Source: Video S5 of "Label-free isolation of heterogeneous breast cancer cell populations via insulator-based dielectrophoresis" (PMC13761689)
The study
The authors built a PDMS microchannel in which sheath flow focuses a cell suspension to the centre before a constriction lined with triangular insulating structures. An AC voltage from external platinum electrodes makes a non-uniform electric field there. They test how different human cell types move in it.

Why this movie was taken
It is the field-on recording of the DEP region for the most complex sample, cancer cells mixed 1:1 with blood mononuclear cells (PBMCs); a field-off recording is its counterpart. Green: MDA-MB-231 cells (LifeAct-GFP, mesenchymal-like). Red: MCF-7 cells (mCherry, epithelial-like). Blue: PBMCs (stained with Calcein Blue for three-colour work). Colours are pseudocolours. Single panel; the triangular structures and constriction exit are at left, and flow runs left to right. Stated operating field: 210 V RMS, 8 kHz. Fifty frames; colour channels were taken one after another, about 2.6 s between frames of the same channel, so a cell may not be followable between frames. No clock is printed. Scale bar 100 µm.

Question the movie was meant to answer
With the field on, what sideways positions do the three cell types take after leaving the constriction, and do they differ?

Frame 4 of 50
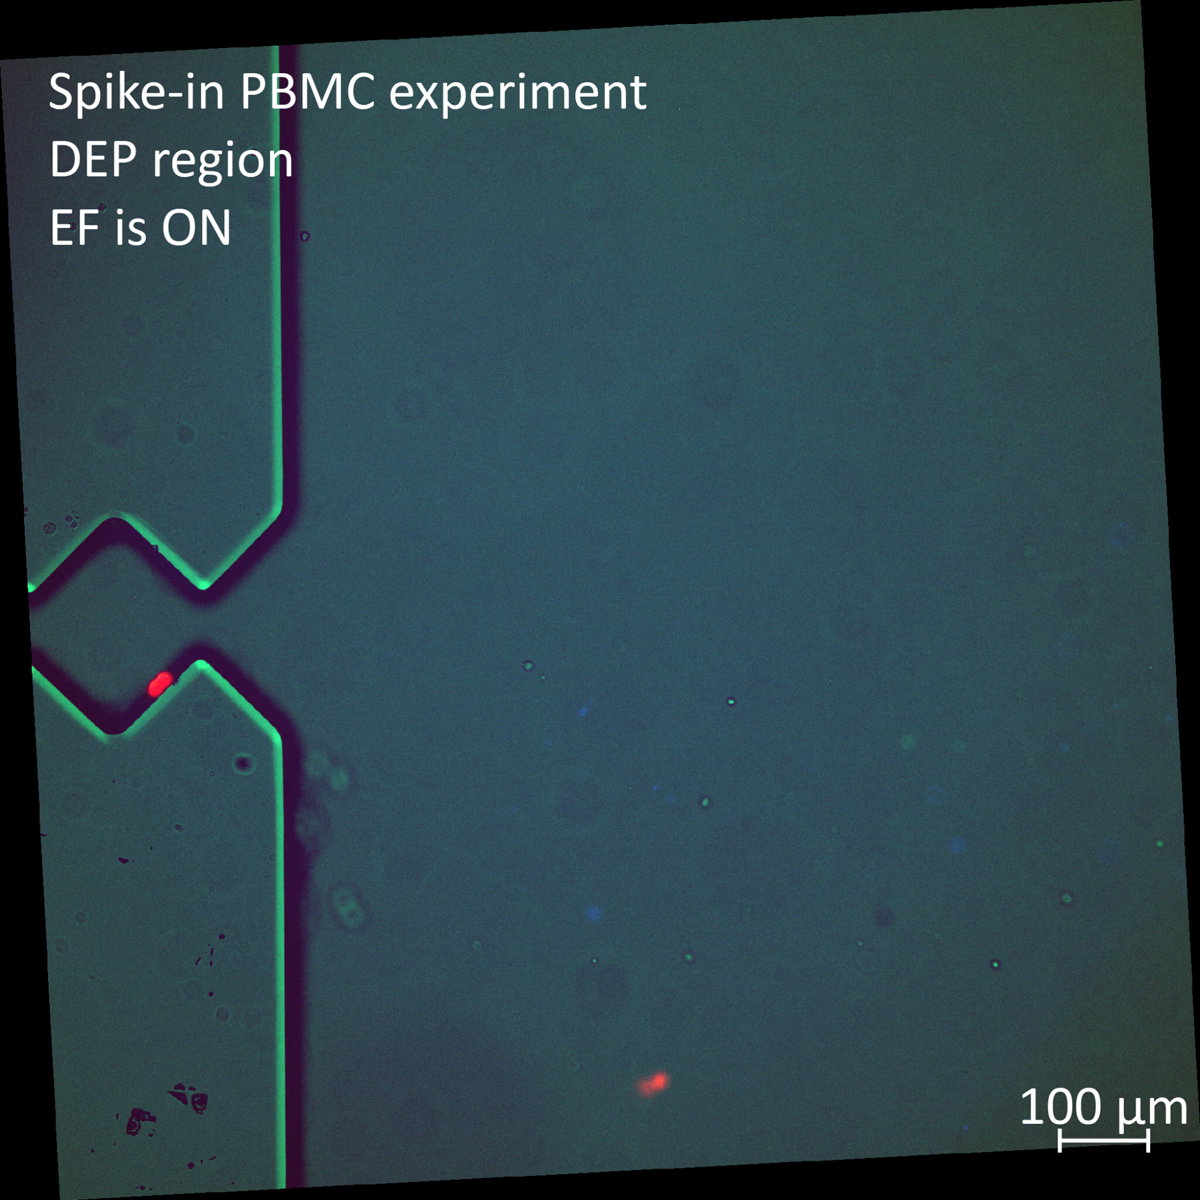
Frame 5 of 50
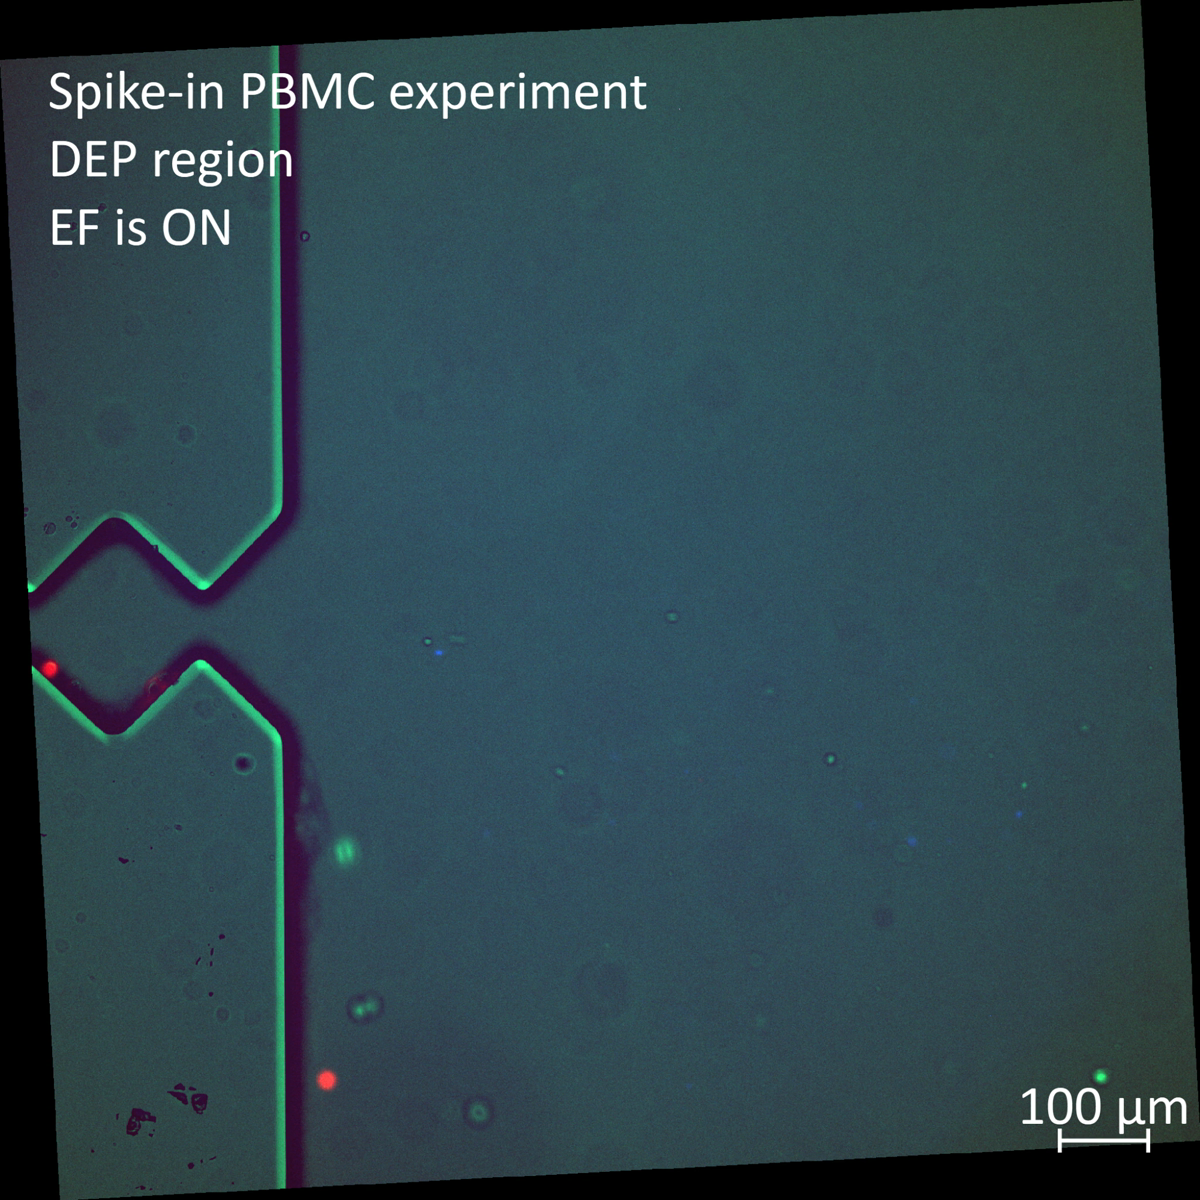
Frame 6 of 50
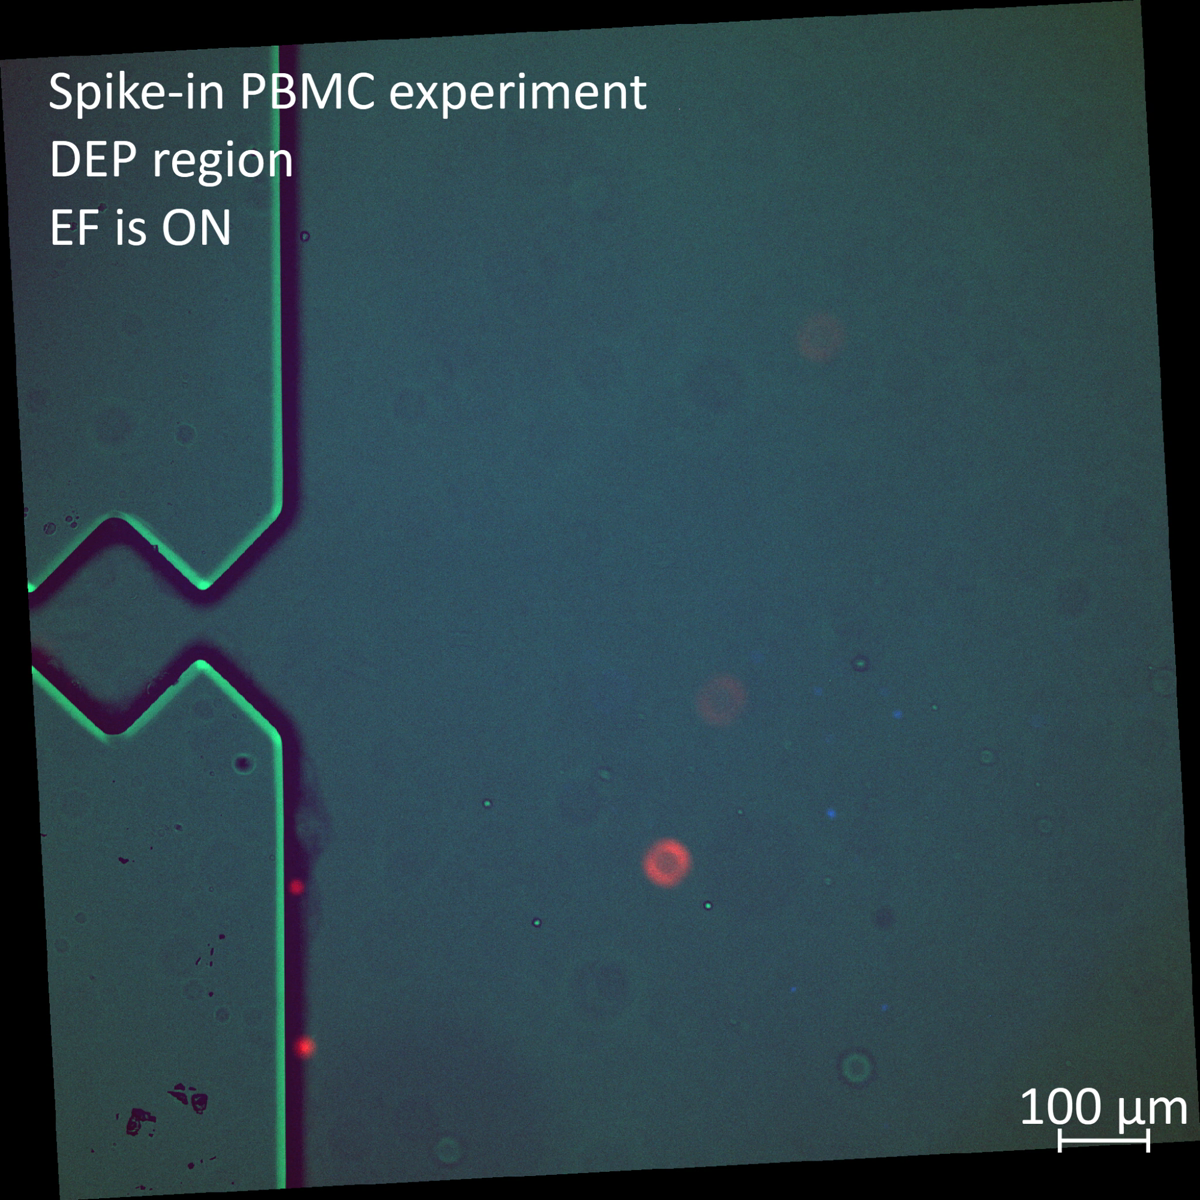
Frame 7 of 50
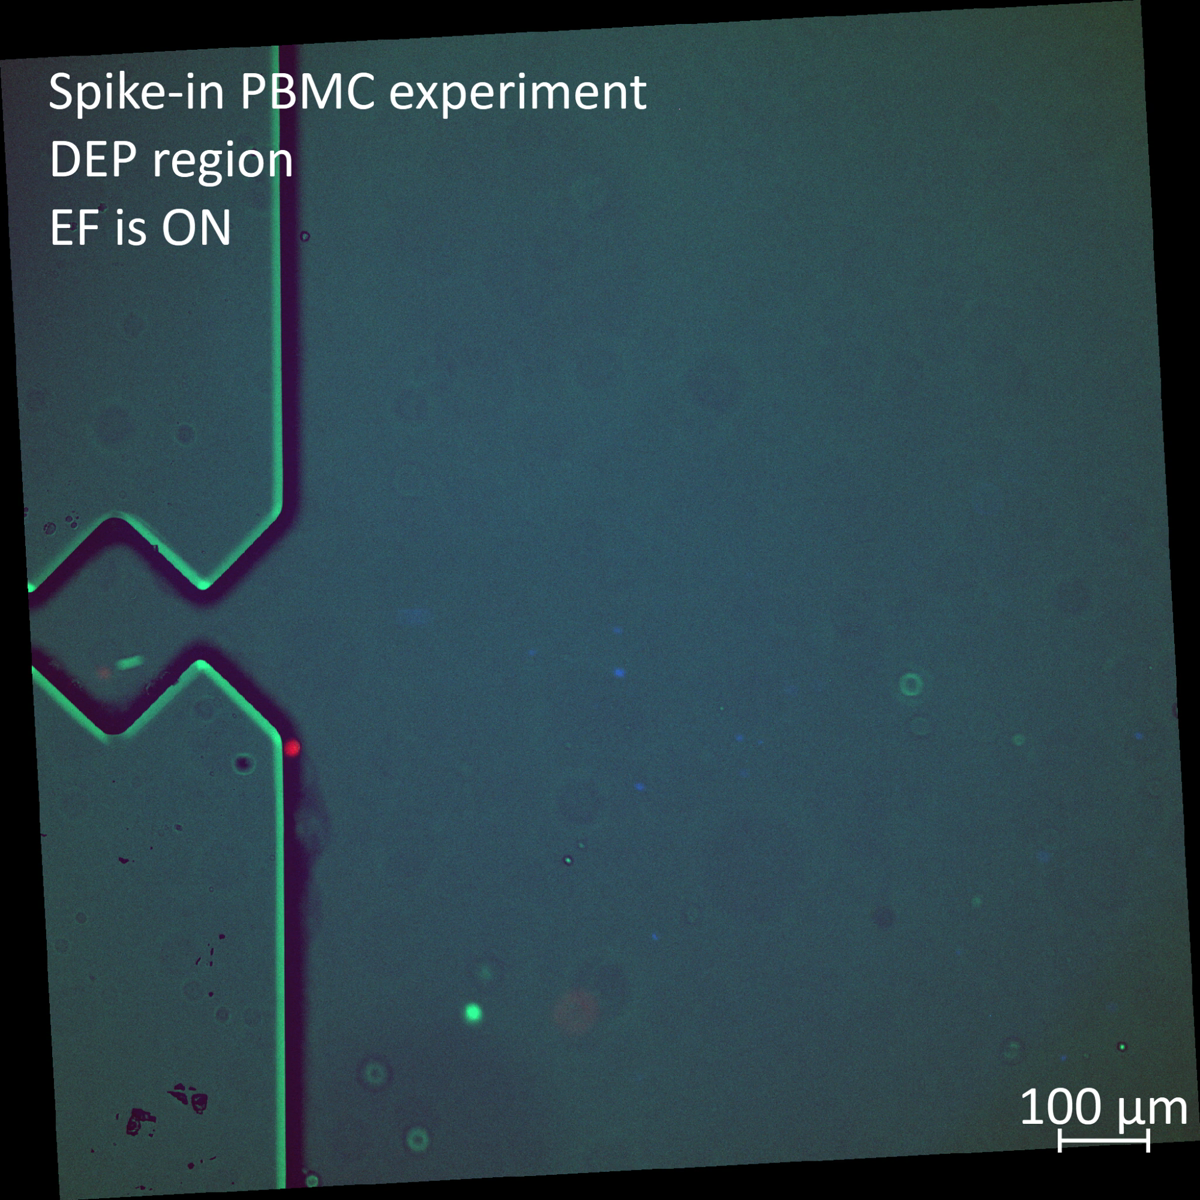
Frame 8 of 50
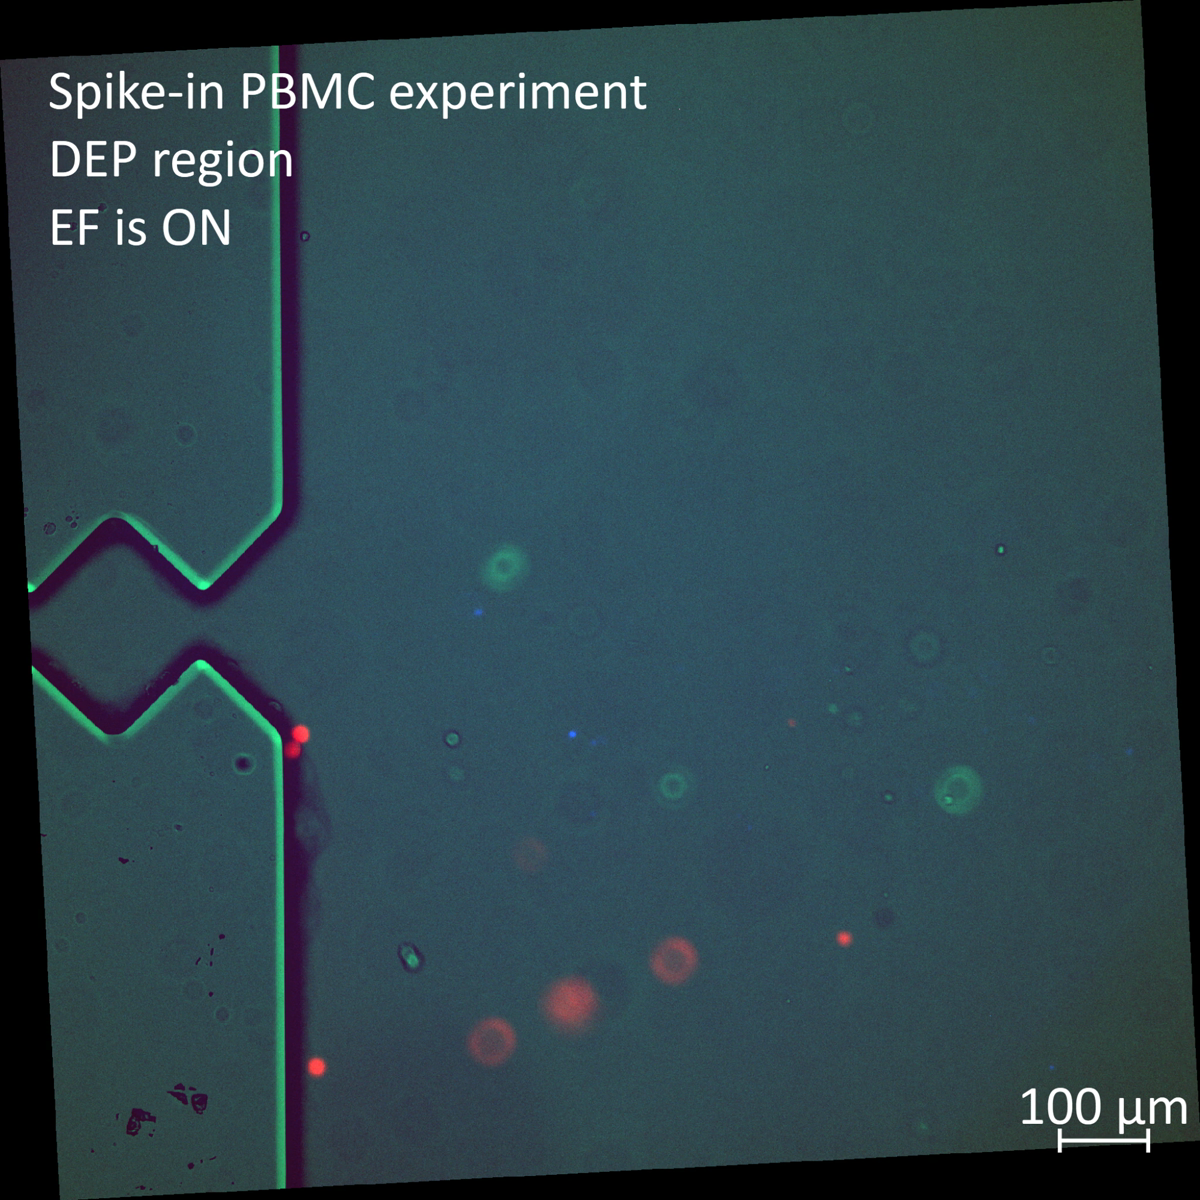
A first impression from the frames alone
MCF-7 cells abruptly lose soluble mCherry, sometimes as a stream that traces the near-wall flow. Seen: a bright MCF-7 pair on the last flank in frame 4 becomes hollow outlines in frame 5, with mCherry running down the wall. Streams were also noted in frames 11, 28 and 42. Similar losses occur in frames 24-25 and 49-50, and a neighbouring bright cell in frame 10-11 argues against bleaching. Established: induced membrane voltage rises with cell radius and local field. Inference: the field that deflects cells also breaches some of them, so the strongest sorting may damage the cells meant for recovery. The 49-50 event is weaker because no stream was seen there.

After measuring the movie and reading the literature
Some sorted cancer cells leak their dye
In a recording meant to show cancer cells being steered by an electric field, about six red-labelled cells held in or just outside the narrow gap lost their internal dye within a few seconds, twice with a clear red stream, although the paper says such leakage was only apparent at a higher voltage; whether the field itself broke them was not tested.

First, what could not be tested. No membrane-impermeant dye was used, and the field-off movies contain 0 (S6) and 1 (S2) red objects in the constriction and exit zone, against 29 and 37 in the two field-on movies. The controls therefore show that streams are absent without field, but not that cells held in the same place without field would survive. That the field is the cause is inference.

What is seen is secure for two places. In frame 4 two bright MCF-7 cells sit on the last insulating flank. One frame later their red is down to about a quarter, two dark-cored outlines remain in a red halo, and a thin ribbon runs round the tip, down the wall and back into the notch; by frame 6 it is almost gone. The lower-wall signal is 20.8 robust deviations above normal, against at most 1.4 on the opposite wall. At the outlet corner a cell is bright in frame 10 and an empty ring in frame 11, with a stream, while its touching neighbour stays bright. Bleaching cannot do this. Three more cells probably empty in place, one of them missed by the first reader. That makes about six cells in five places, chosen by eye, among 29 red sightings in the zone.

Several measurements went against the reading. A blind test for partial red loss at a fixed position found 12 of 130 here but 13 of 227 with the field off, no better than chance, so brightness loss alone proves nothing. The second field-on movie has a clear stream in one frame only, and none of four candidate cells there emptied in place. Some held cells stayed bright.

Electrical breach is still the best explanation (about 75%). The paper's Fig. S4f shows the same streams at about 350 V RMS, and its simulation gives about 1-4.6e5 V/m in the constriction at 210 V RMS, which with assumed membrane values reaches poration levels. Mechanical damage to held cells is the main rival.

The paper reports this leakage at 350 V RMS and says it was not apparent at 210 V RMS. Video S5 is presented under the 210 V condition and shows it, unless it was recorded at a higher voltage. Poration in DEP traps is well known, so this is a new case of a known kind. Dependence on cell size and harm to collected cells remain untested. A voltage series with an impermeant dye, and cells held at the wall without field, would settle it.

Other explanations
(a) Shear, contact or adhesion damage of held cells, or weakened cells bursting in low-salt sucrose, with the field only bringing them there: about 15-20% as main cause. For: field-off movies have 0 and 1 red objects in the zone, so they do not test it. Against: Fig. S4f, stronger release at higher voltage. (b) Bleaching: under 2%; the touching cell stays bright and bleaching makes no stream. (c) Labelled cell replaced by an unlabelled one: about 3% for the pair and corner cell, about 15% for each of the other three places, since rings alone are not diagnostic (S2 field-off has them) and a blind intensity test does not beat chance. (d) Motion streak: about 1%; exposure 5 ms, and the stream bends, spreads, runs both ways from a fixed source and lingers weakly. (e) Defocus: does not explain the pair or corner cell; possible contributor for the two out-of-focus cells, although their rings stay. (f) Heating or electrochemistry: about 5%; 2 mS/m and electrodes 5.5 mm apart, temperature not measured in the text read. (g) Recording made above 210 V RMS: about 10-15%, not testable; it would remove the conflict with the paper, not the leakage.

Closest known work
Nearest: PMC13761689 (source, opened): same device, cell line, frequency and same red stream at 350 V RMS. Left as new: the stream and emptied cells in Videos S5 (and streams in S1), presented under the 210 V RMS condition where the paper says none was apparent. PMC6700080 (opened, passages): 7 kHz AC trap that deliberately porates HEK-293 cells in low-conductivity sucrose; says positive DEP can cause unwanted lysis in high field; same physics, but negative DEP, other cells, no protein stream. PMC13077043 (opened, passages): models DEP trapping then pulsed electroporation of tumour cells, threshold 0.25-1 V; intended pulses, tested on THP-1. PMC7570478 (opened, passages): iDEP review stressing viability, citing 2.8e4 V/m; the simulated field here is several times higher. PMC10294288, PMC6523307, PMC11763957 (abstracts only): intended electrical poration or lysis.

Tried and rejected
Blind search for partial red loss in place: no better than field-off or chance. In-place emptying in S1: 4 candidate positions inspected, none confirmed; they are passing or replaced cells. Plain wall-band mean: too noisy in S1 and S2 because of row banding, replaced by a row-corrected profile. S2 frames 19-23: fixed line on the wall edge with no source cell. Green stream: none, not evidence that MDA-MB-231 cells are spared because LifeAct-GFP binds actin. Frame 42: not accepted. Outlet movies S7 and S8: emptied cells cannot be told from unlabelled ones.

